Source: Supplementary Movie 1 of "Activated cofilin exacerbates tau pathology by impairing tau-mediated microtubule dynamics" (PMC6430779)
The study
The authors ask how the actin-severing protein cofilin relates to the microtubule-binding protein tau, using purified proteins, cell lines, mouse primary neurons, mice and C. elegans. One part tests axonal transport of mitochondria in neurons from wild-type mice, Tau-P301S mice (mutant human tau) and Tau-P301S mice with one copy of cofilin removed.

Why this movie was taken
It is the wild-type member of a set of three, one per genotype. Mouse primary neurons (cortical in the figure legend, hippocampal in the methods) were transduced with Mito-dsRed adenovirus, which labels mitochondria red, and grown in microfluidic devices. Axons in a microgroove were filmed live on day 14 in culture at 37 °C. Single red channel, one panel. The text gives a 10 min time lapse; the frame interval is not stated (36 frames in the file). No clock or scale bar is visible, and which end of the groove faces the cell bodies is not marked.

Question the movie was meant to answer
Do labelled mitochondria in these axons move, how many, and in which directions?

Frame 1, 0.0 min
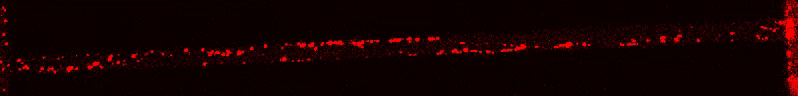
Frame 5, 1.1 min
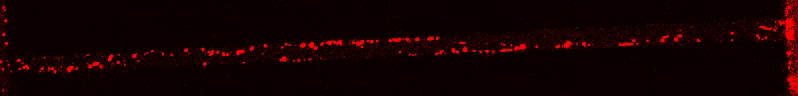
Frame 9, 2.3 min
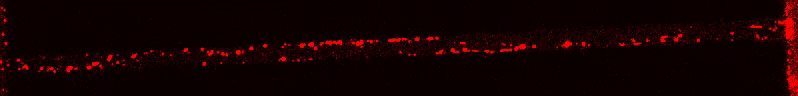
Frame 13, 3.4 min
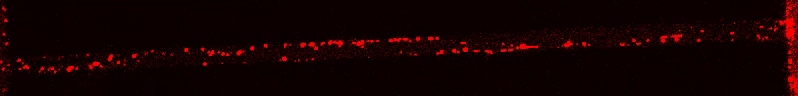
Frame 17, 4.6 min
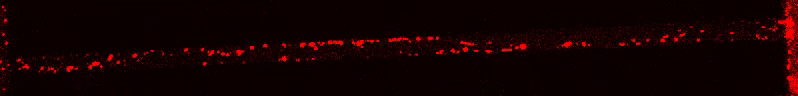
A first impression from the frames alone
A docked mitochondrion seems to be pulled out of place by a traveller joined to it, then drifts back after they part. Frames: from 1.4 to 2.3 min the joined rod keeps nearly the length of the end-to-end pair at 1.1 min, and both of its ends creep together away from the chamber. At 2.6 min the leading part is gone, and the short piece left behind has the chamber-side end the rod had at 2.3 min. Relative to the docked trio just below it, this piece then shifts back toward the chamber, mostly between about 3.4 and 4.6 min, and afterwards holds its place. The notes treat it as a docked neighbour that was merely overlapped; simple sliding past does not predict shared creep followed by return. Inference: the two were mechanically coupled by outer-membrane contact, fusion or a shared cytoskeletal link, and motor pull worked against a compliant anchor that recovered slowly after release. This would make a natural tug test of docking stiffness. The shift is only a few pixels and frame jitter is about one pixel, so the case is suggestive only.

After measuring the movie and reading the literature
Parked mitochondrion shifts, then creeps back, after contact
In one nerve fibre a moving mitochondrion met a parked one, the joined pair crept along together for about a minute, and after they split a smaller piece stayed behind and slowly moved back, but such small shifts also occur without contact, so the cause is unproven.

Two limits come first. This is one event, and a contact-free control counts against its being special: 8 of 86 tracked spots in this movie, 3 of 48 in Movie 2 and 11 of 136 in Movie 3 shift and return by at least one source pixel, though some of these are tracking errors. Movie 2 had no detected encounters at all. The tests for fusion and anchoring (photoactivation, fast imaging, loss of the anchor) cannot be done on these files.

The observation itself is real. A parked mitochondrion sits at the mouth of the groove. Another comes from the chamber side and joins it end to end by frame 5. From frame 6 to 9 the pair looks like one straight rod that keeps its length (6.0-6.3 source pixels) while both ends creep 1.4 pixels away from the chamber. By frame 10 a rod has moved on, and a short piece remains with its chamber-side end where the rod's had been. That end moves from 380.8 to 382.0 by frames 17-22 and 382.6 by frames 27-36, its original position. The trio below and the cluster beside it stay put.

The piece left behind is not the unchanged organelle. It is shorter, with about 35-40% less signal but the same peak brightness, and its far edge ends 1.3 pixels short of the original. The departing rod is brighter than the arriving one. Joining, redistribution and fission fit this best. The loss is not decisive: it lies near the lowest 5% of spots at that time, but 18 of 86 spots lose 30% or more by the end of the movie, and saturation blurs the sums.

Towing is plausible because timing, direction and shared creep agree, but independent wandering is a serious rival. A plain spring is unlikely: tethered endosomes recoil fast when motors let go, whereas this return takes minutes. The next docked spot met by the same traveller was not clearly moved. Of 50 candidate encounters here and 57 in Movie 3, three were flagged in each, and only this one is clear by eye.

The paper reports motile fractions and shows stills and kymographs in Fig. 3. Exchange between moving and stationary axonal mitochondria is known from fly axons, and about one contact in fourteen fuses in cortical neurons. What is left as new is only the partner's shift and slow return, seen once and untested as to cause. Two-colour photoactivation at about 1 s intervals would decide it.

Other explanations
1. Coincidence: the docked mitochondrion moved by itself while overlapped (about 25%). For: the contact-free null, including 3 of 48 spots in Movie 2, where no encounters were detected; a spot at source x about 319 drifts about 2 px without obvious contact. Against: direction and timing match the contact, and the joined ends creep together.

2. Towing by contact without matrix fusion (about 20%). For: joint creep and return. Against: shorter remnant and brighter departing rod, though saturation, tilt or contraction could mimic both.

3. Identity swap: the docked one left, and the traveller's rear fragment or a hidden piece stayed (about 12%). For: changed length. Against: the chamber-side edge returns to its old place.

4. Artefact of drift, focus or registration (about 3%). Trio and neighbours do not follow.

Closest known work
Nearest: PMC4705540 (opened), Drosophila larval axons. Same: stationary and moving mitochondria exchange material by fusion, fission and combined fusion-fission, judged by size change; 27 of 35 events were stationary-moving, at a total rate of 0.05 per mitochondrion per min, similar to the mouse and rat axon rates it cites. Left as new: only the displacement and slow return of the stationary partner, not described in the parts read.

PMC4798454 (opened), abstract: in cultured cortical neurons about 1 in 14 contacts gives fusion; no displacement measured.

PMC4674899 (opened): axonal endosomes on an elastic tether, pulled by dynein, recoil when motors detach. Same pull-and-return logic; differs in organelle, laser-induced tether and fast recoil.

PMC3823856 (opened): docked mitochondria as markers of bulk cytoskeletal motion; no contact-induced shifts in the passages read.

PMC13131845 (opened): simulated mitochondrial collisions and jamming; no tow-and-return in the passages read.

PMC6013701 (title and opening only): rod mitochondria shorten during retrograde transport.

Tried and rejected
Drift, splice or repeated frames: no repeats; the registration jump is corrected. My first claim that the signal was halved: narrowed to about 35-40% after a stricter window. 'Dimmer': replaced by 'shorter', as the peak is unchanged. Bleaching as sole cause: the nearby trio shows no decline, but the movie as a whole fades (median 0.86 by the end) and the neighbour at source x 387 also falls to 0.62 after the traveller has left it, so the loss is weaker evidence than it looks. Uniqueness: rejected by the contact-free null. Second docked spot (source x 365, frames 10-11) as a replicate: within about 0.2 px of its usual place by frame 12, no clear tow. Automated encounter search: ranked this event first in the main movie (-1.41 then +1.11 px), others crowded or contaminated. Elastic recoil: time course too slow. First centroid list was unregistered and overstated the late shift.

